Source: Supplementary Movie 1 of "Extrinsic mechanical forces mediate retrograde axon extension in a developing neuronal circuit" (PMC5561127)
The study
The authors film living zebrafish embryos to learn how the olfactory placode, a group of neurons beside the front of the brain, takes shape between the 12-somite (12s) and 24-somite (24s) stages, and which cell behaviours contribute.

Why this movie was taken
It tests the role of cell proliferation. An ngn1:gfp embryo injected with H2B-RFP mRNA was treated from 12s to 24s with HUA (hydroxyurea plus aphidicolin), drugs used to block cell division. The left panel is the time-lapse: ngn1:gfp (grey) marks early-born placode neurons and also some brain cells. The brain is labelled and the dashed line is its surface. On the opening frame, two still pictures to the right show nuclei (H2B-RFP, red) at 24s, in an HUA-treated and an untreated embryo, as a check on the drug; these panels are black in the last frame. The embryo is mounted for a dorsal view of the head. Frames are 10 min apart; the printed clock runs from 0 to 690 min. A scale bar is drawn, but its length is not known here.

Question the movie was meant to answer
Does blocking cell division change how the placode takes shape, or not?

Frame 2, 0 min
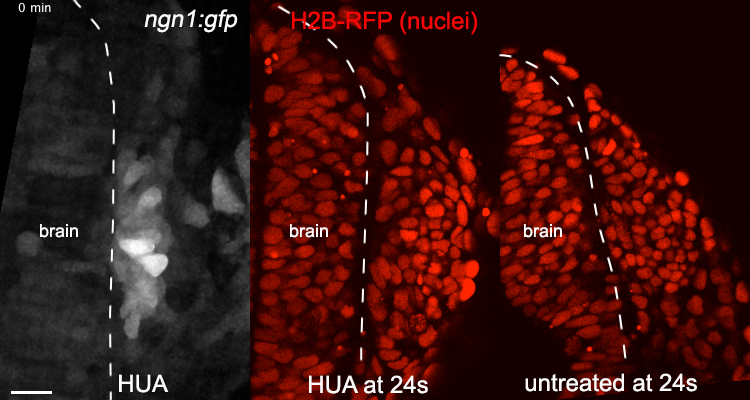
The olfactory placode is assembling from neurons and progenitors packed against the side of the forebrain. Its early-born neurons switch on ngn1, and in zebrafish generally they gather from a long strip beside the brain into a compact cluster whose axons enter the brain. That cluster could form through cell movement, through added cells, or both. HUA separates these possibilities: hydroxyurea depletes deoxynucleotides and aphidicolin inhibits replicative DNA polymerases, so cycling cells stall in S phase, while neurons that have already left the cycle should be little affected directly.

At 12s the ngn1:gfp neurons still form a narrow, uneven strip lying along the brain surface, longer along the brain than it is deep. Two neurons express far more reporter than their neighbours, perhaps because they switched it on earlier. Some cells are tapered or elongated, but no axon can be made out. A few GFP-positive cells lie further lateral, their identity uncertain, and the neuroepithelium is only weakly labelled.

The nuclear stills show the endpoint, not this moment. Nuclei in the HUA-treated embryo look larger and more sparsely packed than in the untreated one, as expected if cells grew without dividing, provided both are shown at the same scale and depth.

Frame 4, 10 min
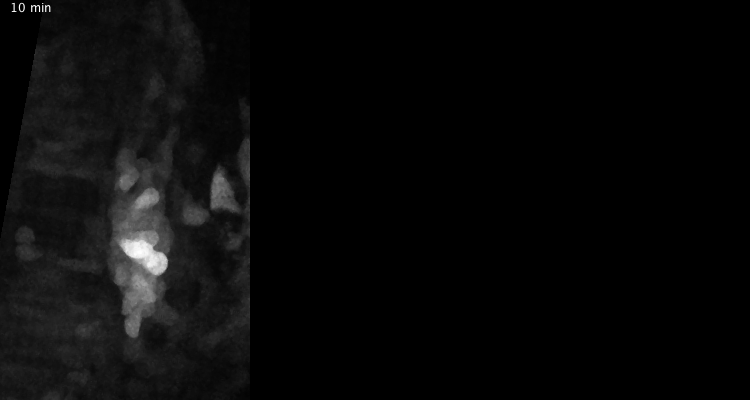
The placode has barely changed shape after 10 minutes. The ngn1:gfp neurons keep the same elongated strip against the brain, with both ends in place, while individual neurons shift and change outline. The two strongest expressers now look rounder and pressed together or overlapping. This suggests local jostling rather than directed convergence, which is too slow to judge over one interval.

The more telling event is in the brain, where a single rounded, weakly GFP-positive cell has been replaced by two smaller round cells side by side. It is probably a neuroepithelial progenitor completing mitosis, although a second cell moving into view cannot be excluded. A division this early need not mean that HUA has failed: the drugs stop DNA replication, so cells already in G2 or M can still divide, and the drugs need time to penetrate. The block should therefore tighten gradually, with a few residual divisions at first.

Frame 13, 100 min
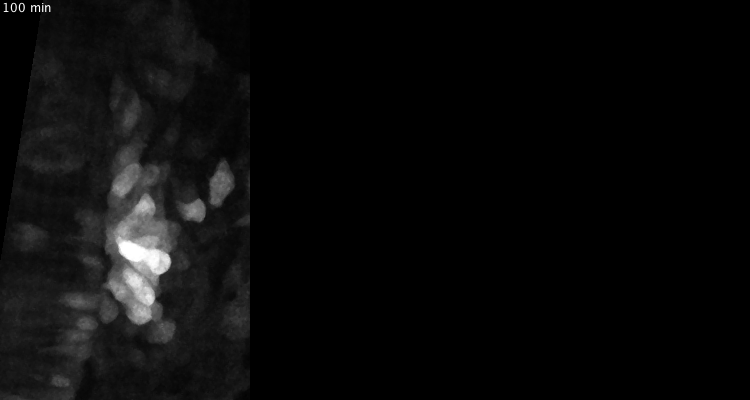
The placode begins to compact from its posterior end while its middle stays put. The narrow posterior tip, nearest the newly GFP-positive brain cells, draws in quickly between 10 and 30 minutes and then holds, and neurons there pack into a blunter group. The two strongest expressers hardly move, so this end probably shortens by cells converging toward the centre. The anterior end has not shortened: faint elongated cells now extend beyond it, either switching on the reporter or moving into view. A dim cell at its lateral side turns vesicular at 50–60 minutes and leaves only a small sphere by 80, probably dying. No clear division is seen among the bright neurons.

Several neurons polarise toward the brain, becoming slanted and tapered with narrow ends at or near its surface. These could be early axon-forming contacts or cells squeezed by packing.

The brain does not stand still. Its elongated, GFP-positive neuroepithelial cells brighten, so reporter expression continues under HUA, and they slide anteriorly past the placode by roughly a seventh of the strip's length in about two hours. The two round brain cells lengthen by 20–30 minutes into parallel columns, as daughters rejoining the neuroepithelium would, which strengthens the case for a division.

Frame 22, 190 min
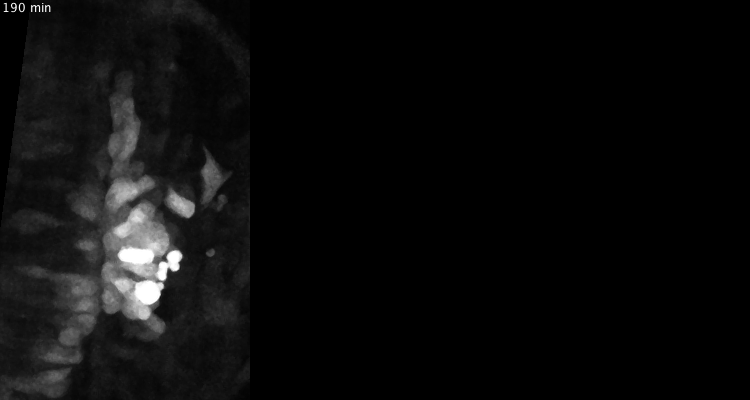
The placode now loses one of its brightest neurons while the rest of the cluster holds together. Between 160 and 190 minutes the more lateral of the two strongest expressers becomes irregular, blebs and breaks into compact bright pieces, which looks like apoptosis rather than division. A neuron nearby, slender and slanted until about 140 minutes, shortens into a very bright ball. It stays smooth and whole, and the small bodies near it lie in line with the dying neighbour's debris, so temporary rounding or an approach to mitosis is as likely as death. Fragments also appear around a lateral GFP-positive cell from 120 minutes, yet a tapered cell remains there. HUA can kill cells through replication stress, but some death also occurs in normal development, so this movie alone cannot assign the cause.

Compaction is modest. The faint cells beyond the anterior end brighten into a continuous chain along the brain that joins the main cluster, so the placode still has a long tail to gather in. Neuroepithelial cells brighten further and keep sliding anteriorly, opposite to the direction the tail must travel, so the brain's movement is not simply carrying the tail along.

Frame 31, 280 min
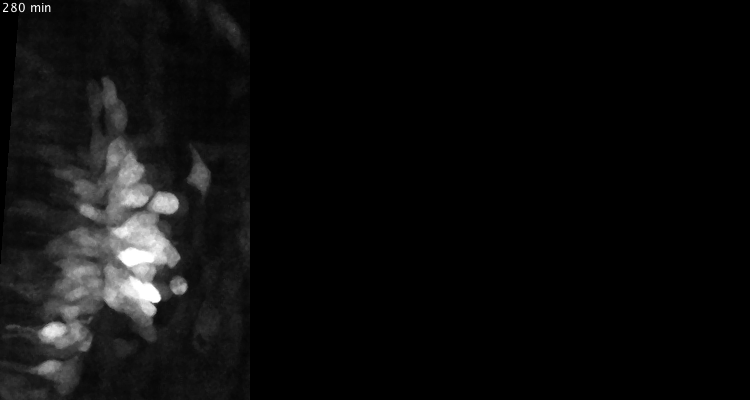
The placode is now gathering its anterior tail. The brightest tail neurons move along the brain toward the centre, mainly between 200 and 240 minutes, and pack against the main cluster, while the central strong expresser stays almost in place. Two slender cells still trail beyond them. One lateral GFP-positive neuron points a narrow end toward the cluster at 220–230 minutes, then rounds up and shifts toward the brain until it touches the cluster. No clear division accompanies this, so cell movement and packing probably drive the compaction, though the force behind it cannot be seen.

The very bright rounded neuron survives: by 210 minutes it is slanted and elongated again, without an obvious division, so its rounding was temporary. The neighbour's fragments scatter, leaving one lateral sphere that dims and looks mottled by 280 minutes, consistent with a corpse being degraded, perhaps inside a phagocyte.

The brain cells' anterior slide is slowing. They keep brightening, and one near the posterior end has a thin process pointing into the brain, suggesting that neuronal differentiation continues under HUA.

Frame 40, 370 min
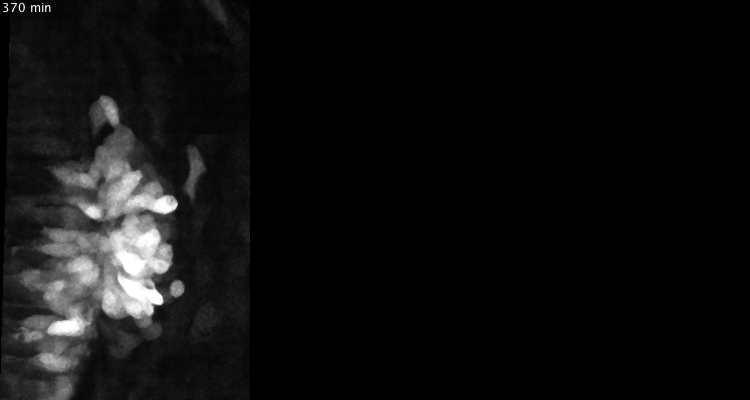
The placode is rounding up as its neurons align toward a shared focus at the brain surface. The anterior tail shortens gradually, leaving one slender pair outside, and the bright neurons at the posterior end pack into a blunt border beside a few faint cells. Neurons now fan out like petals, with wide cell bodies lateral and narrow ends toward the brain. Both strongest expressers in the placode taper to thin points that lean toward the focus, though their ends are lost before they reach it, and the lateral neuron that touched the cluster at 280 minutes is now elongated within the fan. This lasting, shared polarity makes passive squeezing alone less likely. The points may be axons forming from anchored contacts as the cell bodies move, though axons within the brain cannot be traced.

Dark cavities appear in two bright neurons, perhaps vacuoles or unlabelled cells or corpses pressed in; neither neuron fragments. The lateral sphere persists, so clearance is slow if it is a corpse. Brain cells keep brightening, and no clear division is seen while shaping continues.

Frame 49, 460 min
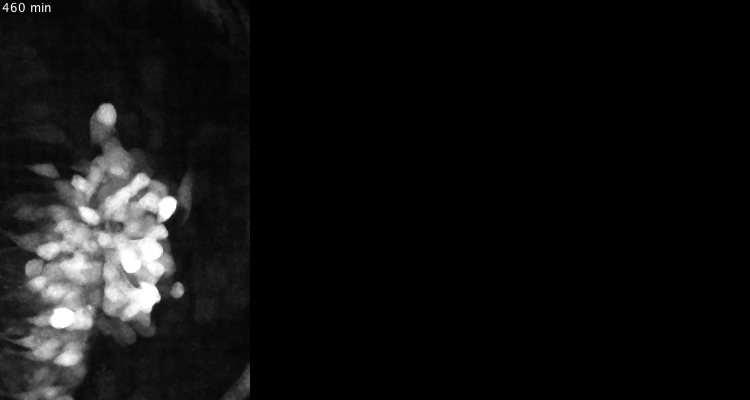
The placode now changes mainly in the shape of its neurons, with only slight further shortening: the tail draws in a little and its last pair, one neuron now rounder and brighter, still trails at the tip. Within the cluster, the strong expresser near the opposite end gathers its cell body laterally. Its slanted wedge becomes a compact body, and around 420 minutes a thin extension runs from it toward the brain. Its lateral edge barely moves, so the body is not clearly migrating away. This supports axon formation behind a body kept lateral, though narrowing of a squeezed neck remains possible. The lateral neuron in the upper fan also becomes compact after a brief irregular phase, without fragmenting.

Brain neurons and progenitors brighten and many taper inward. One spindle-shaped cell separates from its neighbours and shifts deeper, perhaps by migration or movement of its body within the epithelium. The brightest brain cell rounds and deforms without clearly dividing, so shaping continues with no visible addition by mitosis.

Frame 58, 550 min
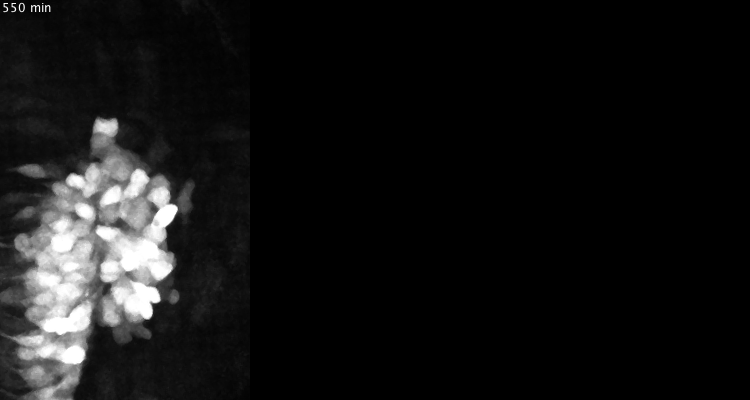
The placode is sharpening into a compact cluster, with only the tail still to gather. The tail shortens slowly, a little faster after 520 minutes, and its tip neuron flattens while remaining attached.

Inside the cluster, many of the long petals become shorter, rounder cell bodies. One rod in the upper fan resolves into two compact bodies between 500 and 540 minutes. It never rounded up first, so two overlapping neurons moving apart is likelier than mitosis, though division cannot be excluded. A bright wedge-shaped neuron still points to the shared focus, while a darker boundary opens beside it between placode and brain. The neurons probably keep only narrow attachments or axons there as their bodies pack laterally, but axons remain unresolved.

The bright lateral neuron rounds, then elongates again by 540 minutes; its recurring dark cavity does not lead to fragmentation. The suspected corpse shrinks and dims, consistent with slow clearance. The brightest brain cell stretches against a neighbour without clearly dividing.

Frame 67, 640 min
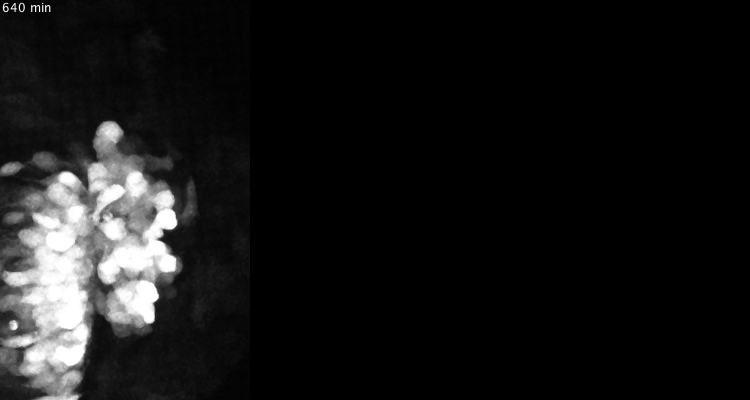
The placode is now refining a cluster that is already compact: total length falls only slightly, and the tail neuron rounds up yet still trails. Inside, neurons keep separating bodies from their attachments. The wedge-shaped neuron at the shared focus withdraws its broad body laterally and rounds by about 600 minutes. Its anterior neighbour is a spindle that already sends a thin process to the focus at 560–570 minutes; the process persists and is curved by 640. A body held away from a lasting contact is what a forming axon would look like, but a progenitor stretched across the tissue would look the same, and its course inside the brain is hidden.

Brain and placode also separate more cleanly along a darker, straighter boundary, with the focus still bridging it.

Small bright fragments appear beside the focus at 640 minutes, and a bright sphere with a smaller piece appears deep in the brain. Both probably reflect cell death, from HUA or normal development. The lateral corpse nearly vanishes, while the bright lateral neuron loses its cavity and survives. No clear placode division is seen, although crowded, saturated bodies could hide one.

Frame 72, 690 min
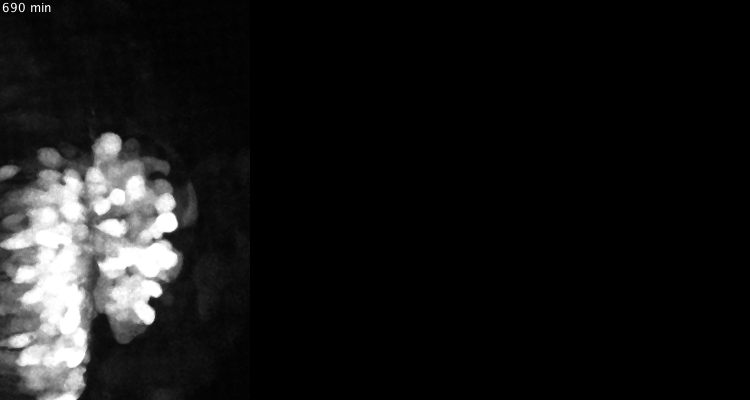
The placode ends as a compact cluster, but one of its cells appears to divide despite HUA. The spindle-shaped cell beside the shared focus retracts its thin extension by 660 minutes, becomes a smooth sphere by 680, and at 690 is replaced by two smaller, similar round bodies. Rounding followed by an equal split strongly suggests mitosis, though with no later frame apoptotic splitting cannot be fully excluded. Its thin extension was therefore probably a progenitor's process, not an axon. The block looks leaky, or this cell escaped it.

The tail neuron draws in mainly by 650–660 minutes, then holds or relaxes slightly. At the posterior end, a faint cell protrudes after 670. The neighbour posterior to the dividing cell still tapers toward the brain. The fragments beside it fade by about 670, probably cleared by neighbours.

Overall, the placode goes from a strip nearly four times longer than deep to a cluster about two and a half times longer than deep, tail included. It shortens only relative to its extent once the anterior tail lit up, and also becomes about half as deep again, so neurons spread laterally from the brain as well as converging along it. With few visible divisions, this favours cell movement and packing over proliferation.

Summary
The olfactory placode assembles as early-born neurons beside the forebrain gather from a strip into a cluster while keeping contact with the brain surface. At 0 min the ngn1:gfp neurons form an uneven strip. The posterior tip draws in quickly at 10–30 min. An anterior tail lights up by 190, moves toward the centre mostly from 200 to 240 min, then shortens slowly with a last step at 640–660, while central neurons stay near the middle. Over the first four hours or so, GFP-positive brain cells slide anteriorly past the placode, opposite to the tail. By 370 min neurons fan out from a shared focus at the brain surface. From about 420 min many cell bodies round up and pack laterally, some keeping narrow extensions toward the brain, and a darker boundary separates the tissues by 550–690 min. The placode ends about half as deep again as it began. In other work the same two steps are described, convergence from both ends and then lateral movement with axons trailing from the brain, beside an anteriorly moving forebrain (PMC11666240). Reporter brightens throughout, so more cells become visible without necessarily being born. One bright neuron fragments at 160–190 min, probably by apoptosis, and a dim one probably dies at 50–80; most of the cluster survives.

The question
Blocking division does not visibly change how the placode takes shape. Under HUA the strip at 0 min becomes a fan at 370 and a compact cluster by 550–690. An untreated embryo in the same study's Movie 2 passes through the same steps: a strip with trailing anterior neurons, narrow ends meeting at the brain surface, then a cluster a little over twice as long as deep, close to the ratio of about 2.4 here. The authors' caption also calls morphogenesis under HUA normal. Nuclear profiles in the HUA still are about a quarter larger in area than in the untreated one, supporting a strong block if the scales match. The brain division at 10 min is early enough to be a cell past S phase, but the probable placode division at 690 suggests a small leak. One treated embryo, filmed on a different schedule from Movie 2 (690 versus 490 min), cannot show whether speed or neuron number is normal.

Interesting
1. Neurons taper toward one focus at the brain surface (370 min), then their bodies round up laterally (420–640). Axons may form behind bodies displaced from anchored tips, as described in untreated embryos (PMC11666240). Moderate confidence, since axons are unresolved here and one such process belonged to a cell that then probably divided. The study's supplementary text reports that cutting single axons did not stop cell bodies moving laterally, so the attachment probably does not drive that movement. Sparse membrane labelling under HUA would show whether tips stay fixed.

2. The two ends gather at different times, the posterior tip within half an hour and the anterior tail hours later, while the brain slides anteriorly. The timing is clear here, the cause a guess. The supplementary text reports that myosin or Rho-kinase inhibitors affected anterior and central but not posterior placode cells, so the ends may use different mechanics: the anterior cells must travel against the brain's slide, while posterior cells move with it. Track nuclei in three dimensions in treated and untreated embryos, with the brain slowed or stopped.

3. A placode cell rounds by 680 min and becomes two at 690. It may have escaped the S-phase block, or have been a G2-arrested progenitor entering mitosis late. Moderate confidence in division, low in cause. Follow H2B-RFP for chromosome separation, with EdU for DNA synthesis and a caspase reporter to exclude apoptosis.

